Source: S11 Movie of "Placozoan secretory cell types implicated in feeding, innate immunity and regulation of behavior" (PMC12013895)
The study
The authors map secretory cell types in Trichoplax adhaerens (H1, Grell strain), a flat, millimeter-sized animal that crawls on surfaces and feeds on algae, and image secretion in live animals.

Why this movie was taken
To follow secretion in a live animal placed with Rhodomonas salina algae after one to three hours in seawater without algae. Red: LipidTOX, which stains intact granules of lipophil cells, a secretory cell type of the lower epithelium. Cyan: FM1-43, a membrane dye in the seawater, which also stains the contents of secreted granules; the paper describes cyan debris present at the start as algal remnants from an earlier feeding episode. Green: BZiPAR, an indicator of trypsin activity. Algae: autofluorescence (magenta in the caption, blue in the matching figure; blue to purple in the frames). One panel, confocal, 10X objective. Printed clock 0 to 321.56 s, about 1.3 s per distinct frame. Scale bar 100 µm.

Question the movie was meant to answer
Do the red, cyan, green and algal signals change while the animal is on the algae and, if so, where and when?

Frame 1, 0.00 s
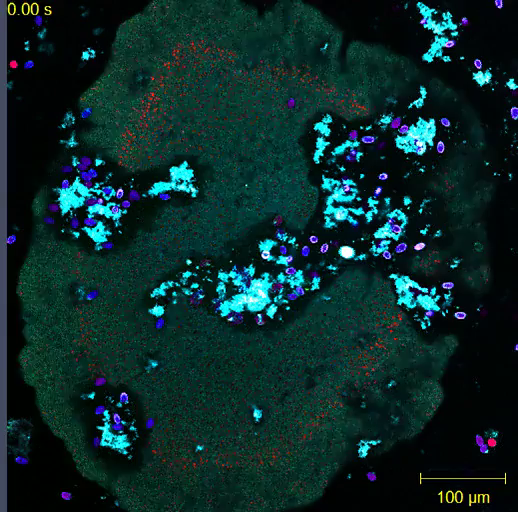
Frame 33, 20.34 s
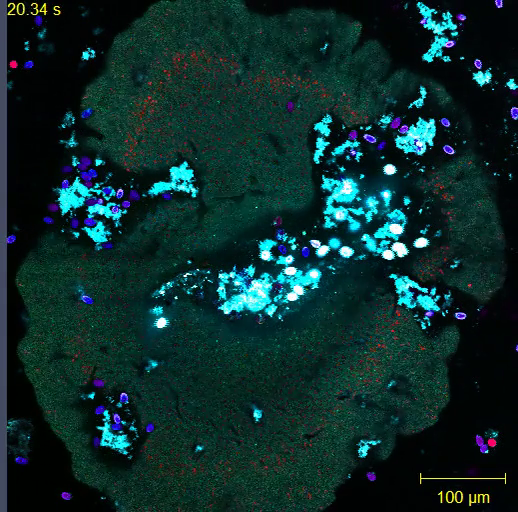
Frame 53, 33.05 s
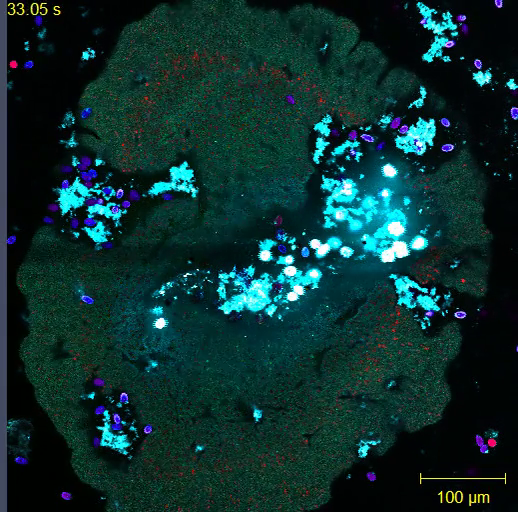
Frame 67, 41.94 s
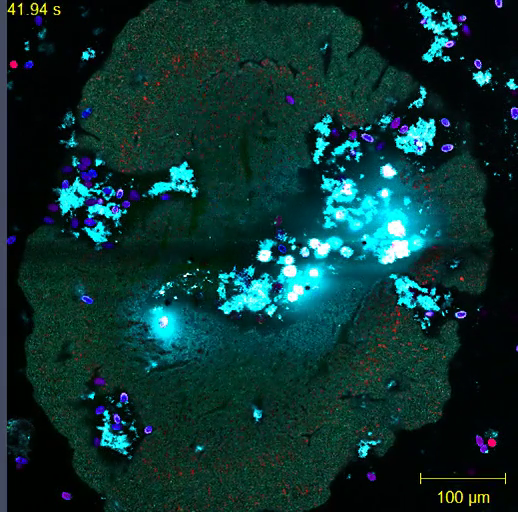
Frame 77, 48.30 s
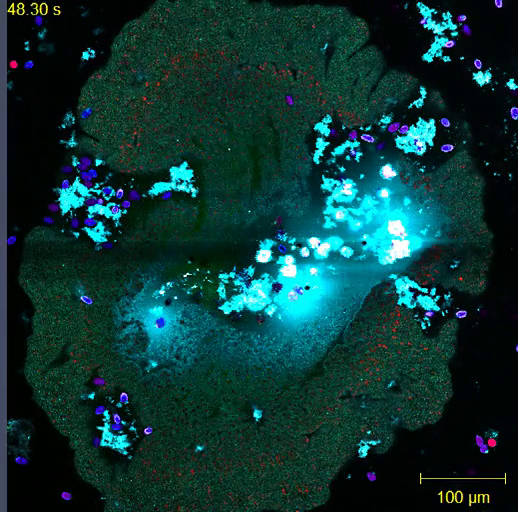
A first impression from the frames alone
One alga survives the lytic burst inside the killing zone, then changes slowly along a different route. Seen: this alga stays compact and unfilled while neighbours within one or two cell lengths saturate by about 21 s and another fills by about 38 s. It still looks like a rimmed oval at 87 s. From roughly 110-147 s its rim brightens strongly, and later it is a round, nearly white ring or disc crossed by a dark slit, which persists to the end without the large halo of the others. Inference: lysis may depend on where granule material lands, or on the state of the alga, and not simply on being in the pocket. The late rim could be secretion coating a resistant periplast, a cyst-like or already altered cell, or delayed permeabilization during protease exposure. The notes treat the pocket algae as one population and do not follow this cell.

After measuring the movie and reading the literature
One alga takes up dye two minutes late
While a Trichoplax bursts the algae under it within seconds, one of 17 algae followed takes up dye about two minutes late, from its edge inwards, and stays behind as a small stained disc; this was seen once, and whether the cell lived and why it was late are untested.

In this recording 1 of 17 algae followed in the feeding pocket takes up dye late; in the one other movie none of 6 does. Viability, depth and the dose of lytic material were not measured, so the cause is open.

When Trichoplax stops on algae, lipophil cells release granules and nearby algae burst within seconds. The first reader picked out one Rhodomonas that did not. The cell is the same object from first frame to last. Of the 16 others, 15 had filled by 17 s and the slowest by 38 s; this one reached the same mark at 130 s. Its rim stained first and its centre later, and at the end the centre was brighter than the pocket around it, so the dye was held by the cell. A blind search for late-staining objects found it and nothing else in the central pocket.

Two parts of the first reading need changing. The alga was not untouched for 110 s: at 7.6-8.9 s it turned, became two-lobed and then lost half its red signal by 12.7 s. And it should not be called a survivor, since late dye entry argues for a lost barrier.

The preferred account is a weak hit followed by slow leakage. Several measurements weigh against certainty. Red loss also occurs in remnant-like algae that never fill. Blue was not lost at the same step. Some algae near the animal dim and recover, so turning or optics may explain the early change. Fresh cyan around the cell was sparse, but equally sparse around a neighbour that filled by 16.5 s. Later damage by enzymes or other pocket contents remains a serious rival; an altered cell, a surface coat or a small depth difference are less likely.

In S12, 6 of 6 counted algae filled by about 21 s. One of them still stayed as a compact stained body, so persistence is not special; only the delay is.

The paper reports algae that were not lysed and says they kept constant intensity. Its Fig 8D shows this cell as an unmarked pink ring. The 2015 paper reports algae left intact outside clusters. Incomplete killing is known. What is left as new is one delayed, non-bursting case inside the pocket. Scoring raw stacks of repeat recordings with a viability dye and depth would decide it.

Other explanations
(1) Missed by granules and made leaky later by enzymes or other pocket contents (about 25%). For: main filling, 100-200 s, overlaps with rising BZiPAR (Fig 8G); the early red loss may be optical. Against: core dye is rising by 83-116 s; the paper says unlysed algae are not decomposed by enzymes. Not tested.
(2) Already altered or cyst-like (about 12%). For: no bright rim at frame 1; a blue body beside debris nearby also never fills. Against: D, G and 'left' lacked a strong rim and filled at 38, 8 and 8 s. No marker.
(3) Dye or released lipid coating an intact cell (about 8%). For: rim leads. Against: core reaches 239/255 and outlasts the surround; at 10X, shell light could contribute.
(4) Different depth, or another object (about 5%). Against: sharp edge, one continuous object. A few microns of depth difference is not excluded.
(5) Display clipping or spectral bleed: cannot make this cell alone late, but affects rates and colours.

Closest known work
Nearest opened: PMC4558020 (passages) and the source PMC12013895. PMC4558020: Rhodomonas brighten within one second of granule release; some scattered algae outside clusters are lysed while others remain intact; animals often pause again and lyse what is left. Same: incomplete killing. Left as new: one alga inside the pocket whose staining is delayed by about two minutes and does not end in a burst. PMC12013895: same recording, intact beside lysed algae, no delayed class. PMC6737977 (opened passages): lipophils within 15 µm of an alga release, then lysis; no delayed cell found there. Not opened, search openings only: PMC13628624 and PMC5509375 (single-cell permeabilization timing in bacteria; the former says some cells respond later than others), PMC2810232 (lysis of R. salina by Alexandrium compounds).

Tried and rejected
Object swap: rejected. Bleaching: rejected, 26 outside algae keep their median signal. Gross defocus: not supported, but a slight change is possible. Late core signal as haze: rejected late (core/surround 1.73 at 318 s), not for 50-90 s. Missing initial rim as predictor: rejected by D, G and 'left'. Unaffected until 110 s: rejected. Red loss as a specific sign of injury: not secure. Local cyan as a measure of granule dose: failed, B had as little as T at 8.9 s and filled. Persistence as a unique trait: rejected, S12 alga c also persists. 'Survives': not supported. Literature searches found nothing closer.

